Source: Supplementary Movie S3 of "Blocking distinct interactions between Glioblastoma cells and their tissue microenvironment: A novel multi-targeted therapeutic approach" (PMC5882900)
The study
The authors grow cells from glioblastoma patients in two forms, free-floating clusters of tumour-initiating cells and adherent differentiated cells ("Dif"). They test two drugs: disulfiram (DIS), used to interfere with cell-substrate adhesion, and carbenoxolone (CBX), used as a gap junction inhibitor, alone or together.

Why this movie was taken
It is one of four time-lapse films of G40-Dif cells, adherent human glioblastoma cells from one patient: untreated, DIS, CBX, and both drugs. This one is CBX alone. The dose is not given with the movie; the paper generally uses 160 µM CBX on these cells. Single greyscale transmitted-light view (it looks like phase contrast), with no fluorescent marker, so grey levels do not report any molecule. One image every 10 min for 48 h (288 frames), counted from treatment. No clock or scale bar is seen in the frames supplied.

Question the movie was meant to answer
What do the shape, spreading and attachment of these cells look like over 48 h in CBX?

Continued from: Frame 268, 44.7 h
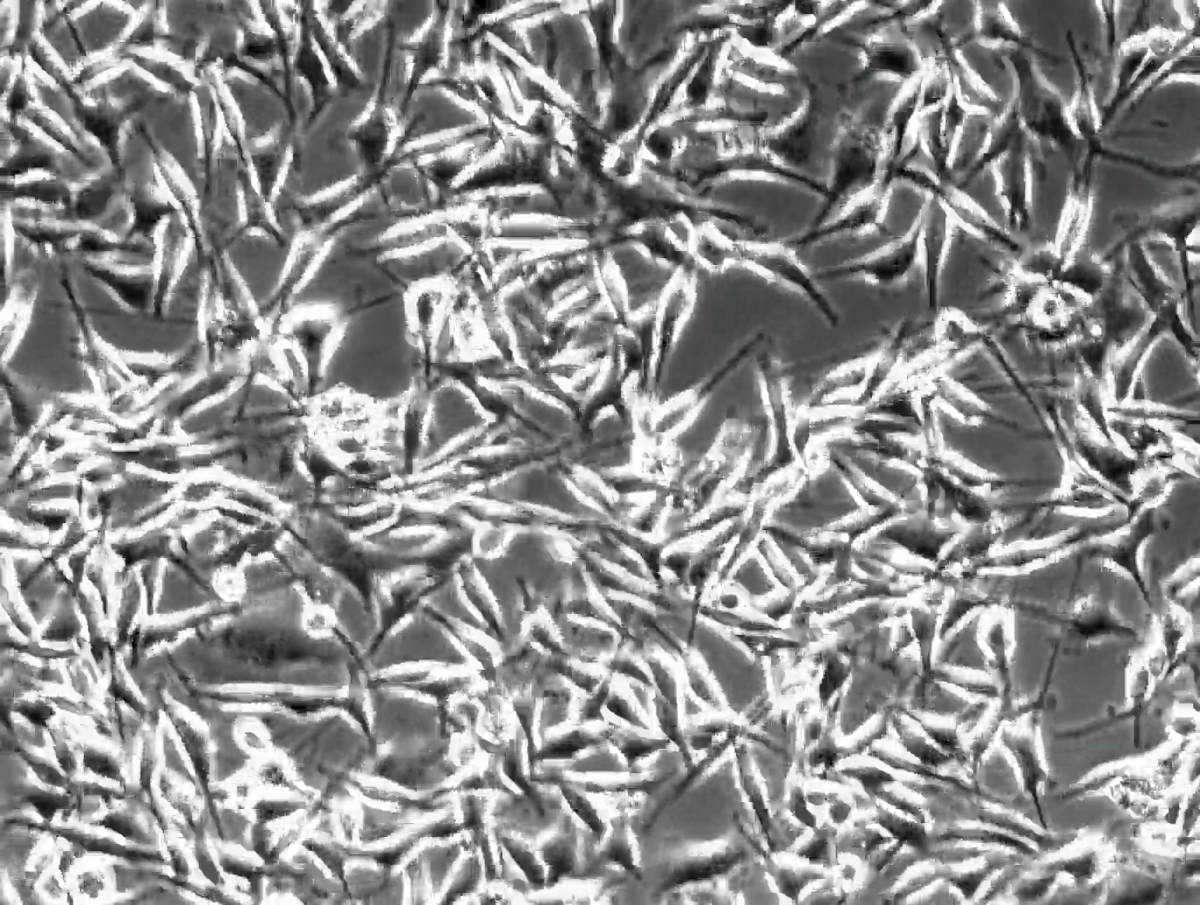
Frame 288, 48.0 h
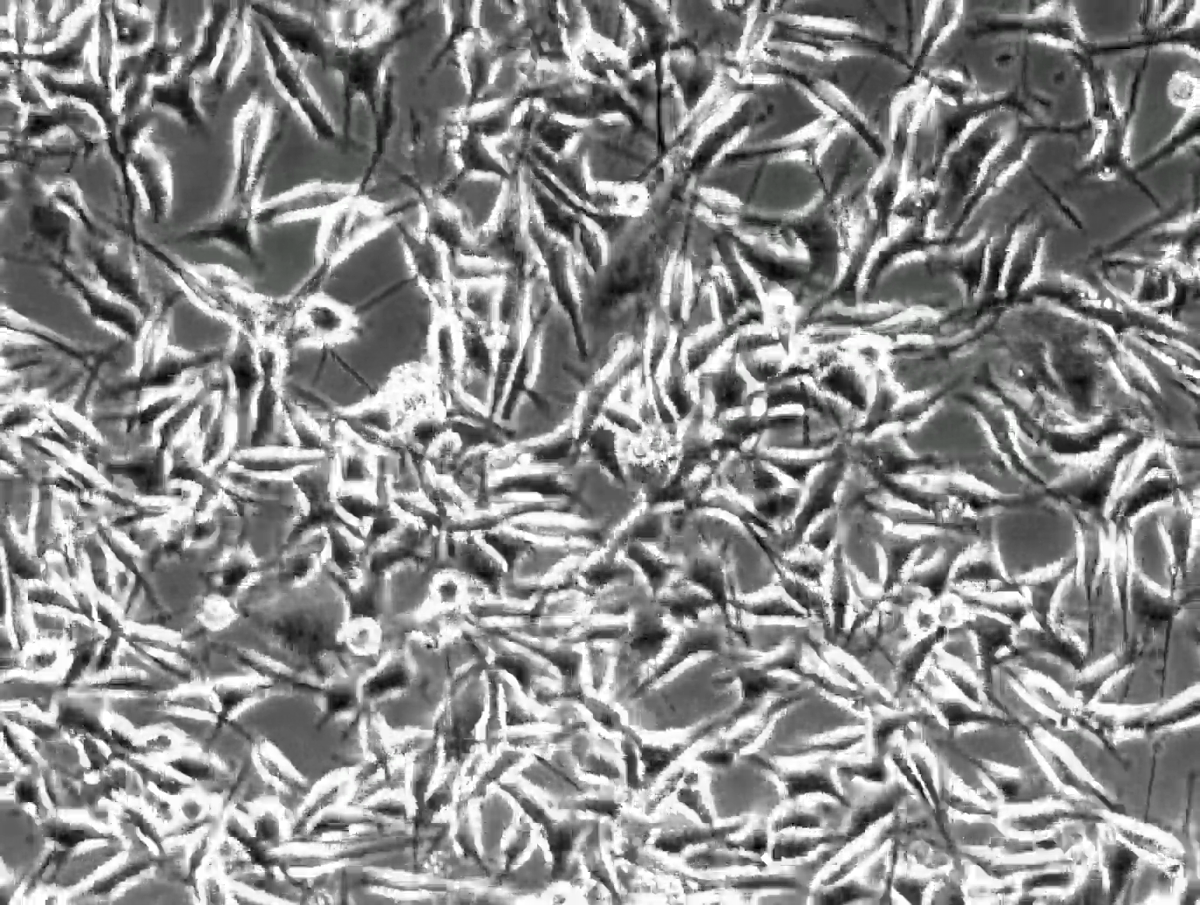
At the end of 48 hours in carbenoxolone, these cells still spread, crawl and divide, and they close the oblique gap together. A cell on its lower margin extends a process that is already forked by 45.2 h and nearly meets tips from the opposite side. Spindles then cross, and bare substrate in this region falls from about a quarter of the area at 44.7 h to less than a twentieth by 46.7 h. Forked tips probably reflect competing actin-driven protrusions before adhesion stabilises one.

Division continues to the end: a sphere right of centre at 47.5 h is a tight pair at 48.0 h, and another near the top pairs between 46.3 and 46.8 h. A grainy sphere at the far upper right stays round from 46.3 h, so delayed mitosis or death is possible there. The broad lower-left cell remains flat throughout, and other thin, spread cells appear.

The culture ends denser, with smaller gaps and only local debris. Its cells cover about 93% of the field, against about 91% in the untreated film. Carbenoxolone alone therefore causes no general detachment here. Most cells do look narrower and more refractile than the broader, more polygonal untreated cells at the same time, which may be a modest effect on spreading or a difference between cultures; coupling was never measured.

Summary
These glioblastoma cells move by balancing actin-driven protrusion, substrate adhesion and actomyosin pull, and they briefly give up most adhesion to divide. In carbenoxolone this cycle kept running for 48 h. At 0 h the culture was sparse, mostly attached spindles and triangles. By 6 h neighbours had changed partners; spheres fluctuated in number but did not accumulate. By 17.1 h the cells had gathered into bands around bare substrate, which later regroupings closed and reopened elsewhere. Spheres became tight pairs, most clearly the isolated upper-right cell between 22.7 and 23.6 h, and others at 26.4 to 26.9 h and 47.5 to 48.0 h. Elongated cells then occupied some of these sites, so daughters probably respread. Cells invaded the central gap from 35 to 38 h and had filled most of an oblique one by 46.7 h. Cells covered about half the field at first and over nine tenths at the end, probably mainly through proliferation, although cells moving in may contribute. Death looked local, marked by persistent granular clumps.

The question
The movie answers this clearly for gross morphology: in carbenoxolone most cells stay attached, elongated and motile for 48 h. Spindles with gripping tips dominate at 0, 17.1, 23.6 and 33.8 h, and the 48.0 h frame shows a dense, attached culture. Broad, flat cells at 23.6 h, 33.8 h and the end show that extensive spreading remains possible. Rounded cells stay a minority, and many fit division.

The companion films show how little the drug does alone. The untreated cells fill the field at a similar pace (about 91% covered at the end, against 93%) and rearrange about as fast: images ten minutes apart are equally dissimilar from about 10 h on. Disulfiram alone loses cover after about 30 h and becomes almost motionless by the end, and the two drugs together round up most cells within 6 h, so these measures would have shown a loss of grip. One difference may be real: under carbenoxolone the cells become more refractile over the first hours and stay narrower than the broad untreated cells. With one film per condition, that could be culture or focus. In another human glioblastoma line, carbenoxolone did not hinder glioma-only migration on collagen IV but increased it, while it slowed invasion among astrocytes (PMC553963), so persistent crawling here is not surprising. Adhesion strength and gap junction block were not measured, and the dose is not given.

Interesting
First, long, straight processes recur, and some are active. One tip advanced and then held its place (21 to 22 h); another advanced, its process lengthening until 34.3 h, and then collapsed from the tip by 35 h. I am fairly confident that these two were not merely slow-releasing tails, although others, such as the one at 18 h, were. Paxillin, actin and membrane reporters, with untreated controls, would test this and distinguish tumour microtubes.

Second, a few cells stay round for hours: one right of centre from about 27.6 to 33.4 h, and one at the central gap's edge from about 34.6 to 40.2 h, possibly even the same cell. This exceeds the clean divisions, which took about an hour. They could be arrested in mitosis, unable to respread, or dying. Tracking suggests that untreated cells do this too, so I would not blame the drug. A histone reporter and a death dye would decide. Separately, one broad, dark, granular cell alternated between compact and flat (27.3 to 28.9 h); it could be senescent, polyploid or carrying engulfed debris, with low confidence.

Third, refractile clumps persist for hours while spindles converge on them. The central one was pulled up and then back by about two cell diameters (22 to 26 h), and two in the upper left merged by 39.3 h. Living cells may tug, compact or engulf dying neighbours. I am fairly sure the clumps are moved, but unsure they are dead or engulfed. Annexin V, a caspase reporter and pH-sensitive labelled debris would test this.

